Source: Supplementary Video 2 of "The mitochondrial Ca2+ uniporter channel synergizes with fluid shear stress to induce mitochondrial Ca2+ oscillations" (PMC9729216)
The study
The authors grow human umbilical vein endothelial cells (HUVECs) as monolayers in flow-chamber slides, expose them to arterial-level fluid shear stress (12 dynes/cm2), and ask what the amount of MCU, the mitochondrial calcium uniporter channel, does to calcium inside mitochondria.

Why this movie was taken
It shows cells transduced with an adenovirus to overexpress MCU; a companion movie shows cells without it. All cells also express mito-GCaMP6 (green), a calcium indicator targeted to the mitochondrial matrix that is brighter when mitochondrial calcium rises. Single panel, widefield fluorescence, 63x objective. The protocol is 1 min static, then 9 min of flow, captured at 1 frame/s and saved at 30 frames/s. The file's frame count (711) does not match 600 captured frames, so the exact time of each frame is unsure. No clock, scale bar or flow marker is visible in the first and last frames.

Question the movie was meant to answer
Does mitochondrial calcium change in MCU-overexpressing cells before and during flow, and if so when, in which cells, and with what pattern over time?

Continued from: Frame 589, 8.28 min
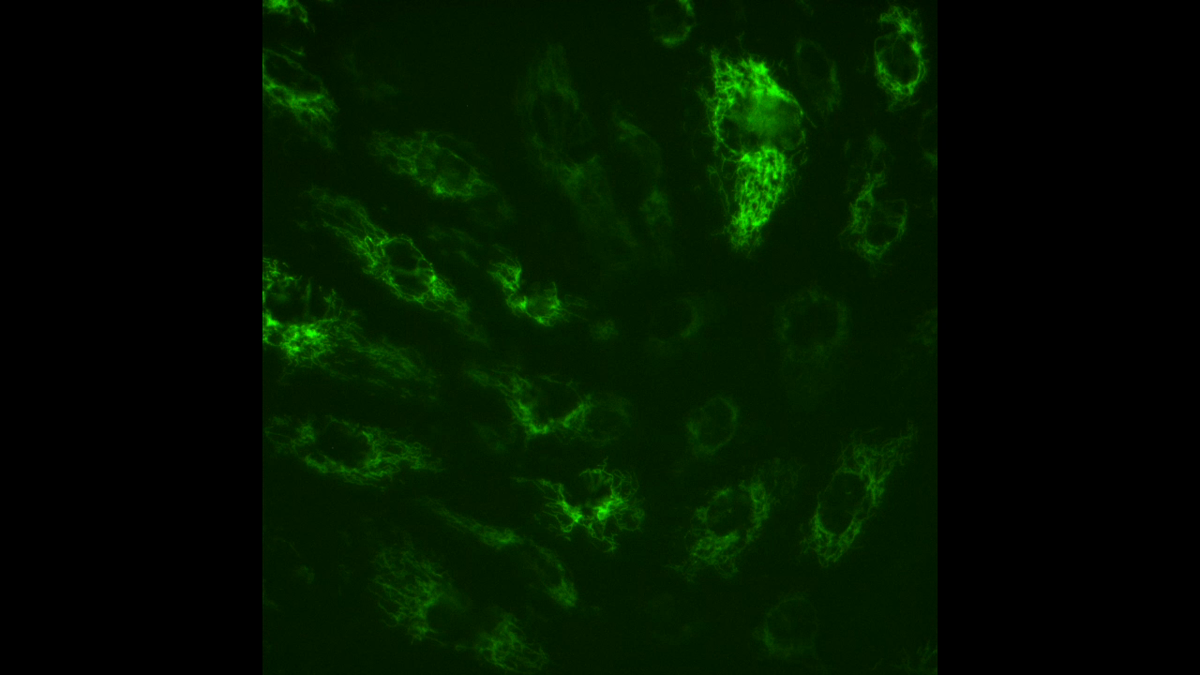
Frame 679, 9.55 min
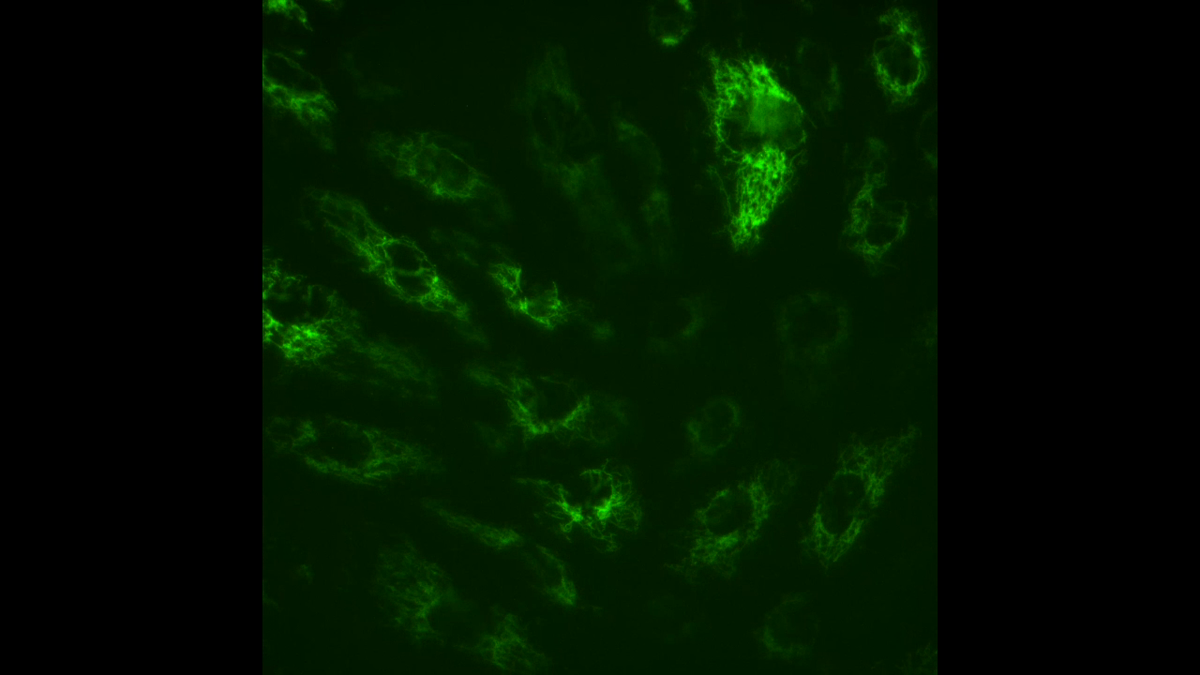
The endothelial cells are still oscillating. The oval lower-left cell pulses near 8.62, 8.96 and 9.32 min, so its brightening is part of a regular train. The star-shaped cell and the pale lower-left cell each pulse about four times, now peaking within a second or two of each other; the upper-left corner cell pulses more slowly, about every 35 to 40 s. The elongated cell still has irregular rises of about 10 to 15%, and the spots beside its nucleus brighten and fade with them.

Over the movie so far, a quiet static minute and a step confounded by imaging were followed by brief individual transients, then oscillations that began in two lower-left cells and grew to include about ten. Cells without extra MCU, in the companion movie, take the same initial step but show no comparable trains. That supports high uniporter capacity as what makes the repeated calcium cycles visible in the matrix, although two fields cannot exclude other differences.

The brightest cell remains smooth, so the response is unequal even here; sensor saturation, MCU dose or cell state could explain that. Slow fading shared by most cells fits bleaching. Networks remain filamentous, without visible overload damage.

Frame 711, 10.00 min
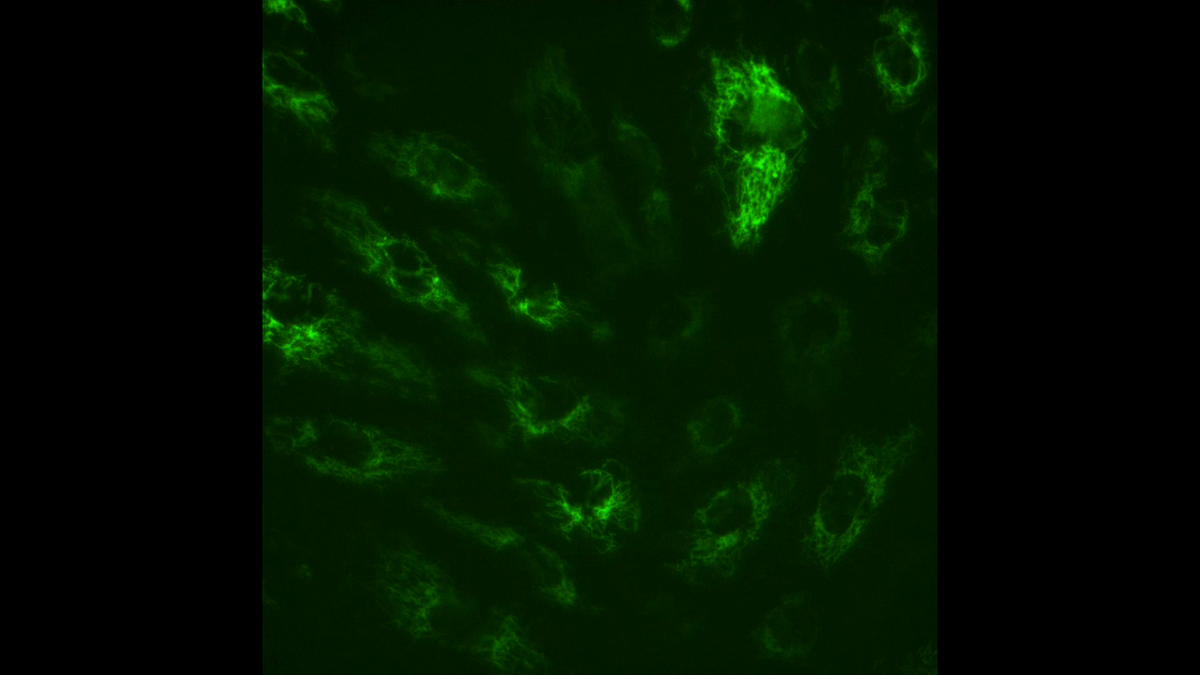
The matrix calcium oscillations persist to the end of the recording, in several endothelial cells and in sequence. The oval lower-left cell peaks first, near 9.69 min, gaining about half of its base signal within 10 s and returning to it. The upper-left corner cell follows with about 18%, then the star-shaped cell with about a third and the pale lower-left cell with about a quarter, close together near 9.8 min. The brightest cell stays flat through all of them.

A quick rise, slower fall and return to the previous base fit a calcium pulse delivered by ER release, taken up through MCU and cleared by exchangers. Focus cannot easily account for it: these cells rise at different moments, and the integrated signal of each rises as well.

The cycles show no sign of dying out and, in the star-shaped and oval cells, are among their largest of the recording. Repeated loading is therefore still matched by clearance. Mitochondria remain filamentous, with no visible overload damage after several minutes of cycling.

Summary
Endothelial cells turn the drag of flow into calcium signals: calcium enters and leaves the ER, MCU carries some into the matrix, and exchangers such as NCLX return it. Here, MCU-overexpressing HUVECs kept a quiet mito-GCaMP6 baseline to about 0.82 min. At about 0.85 min, probably flow onset, nearly all cells brightened, most of them about twofold, in one frame; cells without extra MCU did the same in the companion movie, so imaging may contribute much of this step. Individual transients followed (upper-centre pale cell, peak near 1.1 min) and the left-edge cell lost signal by 1.97 min while in focus. Oscillations then emerged in the pale lower-left cell (small by 3.21 min, clear by 4.48 min), grew in the oval cell (20 to 40%, about every 20 s by 5.75 min) and reached about ten cells by 9.55 min, continuing to 10.00 min. They were largely asynchronous. The underlying slow fade fits bleaching, focus drift and some efflux. Networks stayed filamentous, with no visible overload damage.

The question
Yes: matrix calcium changes during flow. It is steady in the static minute, and after onset many but not all cells develop repeated pulses. The clearest are the oval and pale lower-left cells (from about 3.2 to 4.5 min) and the star-shaped cell (from about 6.3 min); the brightest cell shows none. Most rhythms lie near 20 s by the movie's labels, some slower, and each pulse returns to a slowly falling base. The same measurement finds almost no such peaks in the companion movie, which links the pattern to extra MCU. Static MCU-overexpressing cells are not shown beyond the first minute; the same laboratory reports that they do not oscillate (PMC9908435). The size of the initial step is unresolved, because it coincides with shifts of field and focus and is shared by the companion movie. Flow onset is unmarked, and uncertain frame timing means the periods could be about a fifth longer.

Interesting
First, some neighbours may be coupled. From about 7.5 min the star-shaped cell peaks within seconds of the pale lower-left cell, having started later at a slightly different pace. Gap-junction or paracrine signals could align them, but similar periods could coincide by chance. Confidence is low; blocking connexins or ATP receptors would test this.

Second, the elongated cell behaves differently: sudden, irregular jumps of 20 to 30% (5.21, about 7.0 and 7.97 min), with small bright spots beside its nucleus during the last. Mitochondria close to ER release sites may load first. Confidence is moderate for the jumps, low for the spots; fast confocal imaging with an ER contact marker would help.

Third, the brightest cell, probably the one with most sensor, never oscillates. High sensor load might buffer matrix calcium or saturate, or that cell may have less MCU. Its diffuse glow by the nucleus is present from 0.00 min and rises and fades broadly with its network, so it is probably out-of-focus mitochondria. Confidence is low; MCU staining and a lower-affinity sensor would decide.

